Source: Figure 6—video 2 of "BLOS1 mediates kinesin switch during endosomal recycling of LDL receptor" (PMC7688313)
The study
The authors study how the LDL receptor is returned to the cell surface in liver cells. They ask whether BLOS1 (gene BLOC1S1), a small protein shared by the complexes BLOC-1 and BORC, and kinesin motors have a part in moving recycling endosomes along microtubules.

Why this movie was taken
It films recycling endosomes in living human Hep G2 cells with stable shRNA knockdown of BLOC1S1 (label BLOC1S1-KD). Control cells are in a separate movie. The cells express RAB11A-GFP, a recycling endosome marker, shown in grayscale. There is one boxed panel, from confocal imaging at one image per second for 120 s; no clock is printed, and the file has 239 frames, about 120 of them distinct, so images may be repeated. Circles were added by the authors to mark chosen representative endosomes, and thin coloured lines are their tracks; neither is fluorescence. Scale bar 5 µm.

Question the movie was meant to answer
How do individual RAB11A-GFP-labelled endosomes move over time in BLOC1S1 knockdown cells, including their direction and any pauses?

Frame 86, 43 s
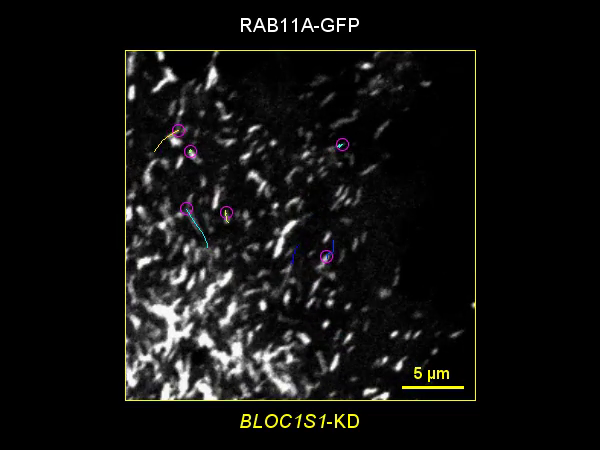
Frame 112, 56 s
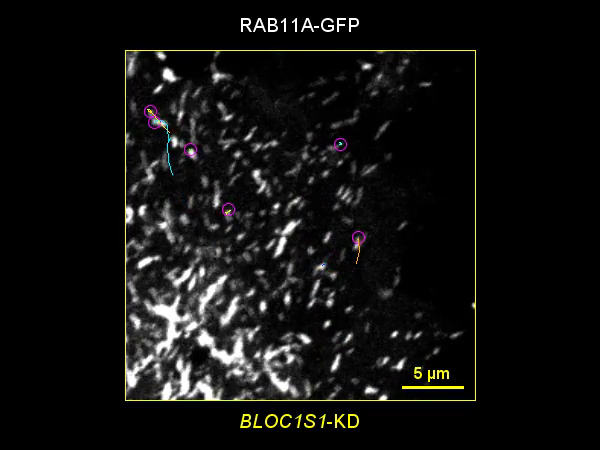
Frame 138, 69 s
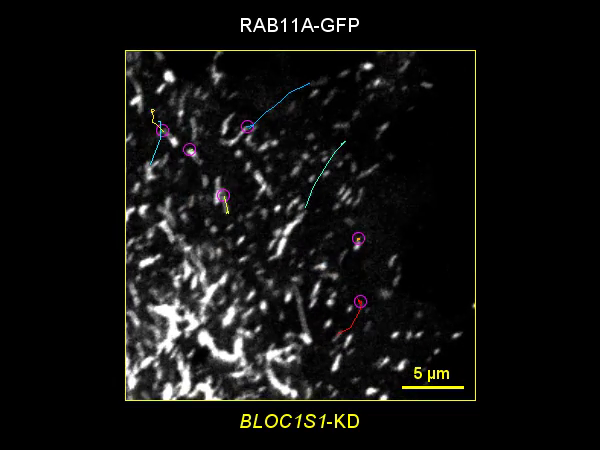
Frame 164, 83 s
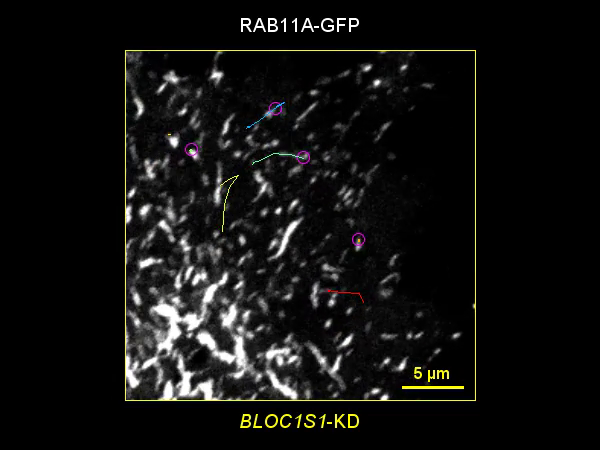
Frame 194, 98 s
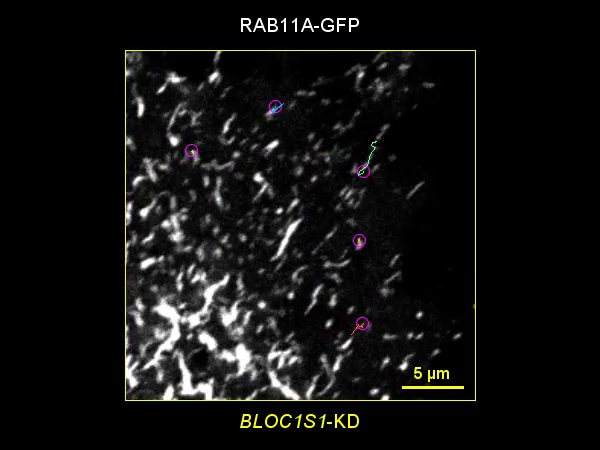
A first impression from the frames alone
Several inward runs end at one stationary tubule, which may act as an intermediate docking station. Frames: tracked endosomes end or stop beside this tubule at about 37 s, 68 s, 113 s (the 12 µm run) and 120 s (the former 10 µm outward runner). The 5 µm outward runner is also heading toward it at the end. The tubule stays in place. Around 61 s it looks like two adjoining rods, and by about 72-78 s it looks like one smoother, longer tubule, after the 68 s arrival. From about 103 s its inner end looks separated again. Inference: retreating endosomes may be captured by, or fuse with, a stationary RAB11A tubule rather than returning all the way to the central clusters. A microtubule bundle shared by chance would look similar.

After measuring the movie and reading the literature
Endosomes mostly pass one bright tubule, not dock
In one BLOS1-depleted liver cell, of four inward runs said to end at one bright recycling tubule, two slide past it, one lines up with it end-on and may overlap or briefly join it, and one is cut off by the end of the movie.

What could not be tested comes first. Docking or fusion needs content mixing and a microtubule label, and this movie has one colour at one image per second. The comparison that could be run, arrivals here against matched tubules, showed no clear excess: 17 run ends against 16 and 15, from a linker that over-links.

The bright oblique tubule is real but not fixed: it drifts about 0.7 µm and changes most in the first 40 s. Four author-tracked runs come close to it in this one cell. The moving objects are mostly faint tubules several micrometres long, with the circle on one end.

Two of the four pass by. The first touches the bright tubule at about 20-24 s, swings off and slides on to another structure. The 12 µm run at 113 s travels down the right side as a separately resolved tubule and rests beyond the inner tip, with no gain in the bright tubule. A third reaches the outer tip only in the last seconds.

One of four, at 68 s, looks like an arrival. It comes in at about 2 µm/s, lines up with the outer tip, and a tail appears at the inner tip in the same second. Signal rises 7.5%, the largest step after 40 s, and is back to baseline by 84-91 s. Against fusion, the rise is in the outer half and not measurable in the inner half, larger steps occur at 8-13 s, and 8 of 9 other bright structures show larger percentage steps at some time. Overlap on one track is the simpler reading. The change from two rods to one adds little, since the side rod stays visible until about 90 s.

Traffic round this tubule is high, second among bright structures, but 9.5% of random placements equal or exceed it. Bright structures in the control and KIF3A-KD panels also sit in above-average traffic.

The likeliest account, by inference, is a shared microtubule lane or intersection. The paper supports that kind of event: endosomes pause at intersections, and after BLOS1 loss 77% of anterograde pauses there end in reversal, against 10% in control. Figure 6c prints the first runner moving along this same tubule. Brief joining of Rab11 carriers with larger endosomes is known in another setting, as are pausing and detouring at intersections. What is left is one ambiguous contact. As a docking station, the claim is not supported.

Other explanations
(a) Brief fusion or kiss-and-run at 68 s, one event only (about 30%). For: end-on alignment, step above other steps after 40 s, return in about 20 s. Against: signal rises in the outer half but not measurably in the inner half, as overlap would give; larger steps at 8-13 s; saturation; 8 of 9 other structures show larger percentage steps. Overlap on a shared track is preferred.
(b) A general docking station that captures retreating endosomes (about 5%). For: four tracks come close; ring traffic second highest. Against: 2 of 4 bypass, 1 of 4 unfinished, no clear excess over matched tubules.
(c) Author-selected tracks plus coincidence in a crowded field as the whole account (about 15%). For: P of 0.05-0.09. Against: the traffic map, which excludes overlay pixels, also shows a lane.
(d) Passage in another focal plane: fits the bypasses; cannot be separated in one plane.

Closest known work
NEAREST: PMC7688313 (source, opened): same cell field; pauses and reversals at intersections, and KIF13A tubule tips retracting on meeting other tubules. What is left as new is one unresolved end-on contact at 68 s between two RAB11A tubules.
PMC9359993 (opened at passages): FERARI kiss-and-run of Rab11 vesicles with SNX1 sorting endosomes, worm intestine. Same: a Rab11 carrier briefly joins a larger endosome. Differs: partner is a sorting endosome and cargo flow was examined.
PMC5482975 (opened at passages): vesicles pause at tight microtubule intersections and go round obstacles off-axis. Same geometry; different cargo.
PMC6280653 (opened at passages): Rab22A, BLOC-1, BLOC-2 and KIF13A in making recycling tubules; biogenesis, not arrivals.
PMC2533098, PMC9081326, PMC9845747 (not opened, search abstracts only): myosin-Vb tether on peripheral endosomes; reviews of KIF13A and of motor-driven endosome movement, fusion and fission.

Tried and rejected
Tests the docking claim needs: content mixing (photoactivated or two-colour RAB11A) and a microtubule label cannot be run on this one-colour movie; arrivals against matched tubules came out with no clear excess (weak linker); arrivals in control cells were not traced.
The run linker over-links (484 runs), so it is not proof either way. The whole-box brightness sum was replaced by a tight mask. Whole-field phase correlation gave a 9 px x-shift, also found on the tubule by template matching. Kymographs and the traffic map recover the runs seen by eye, though overlays hide parts of tracks.

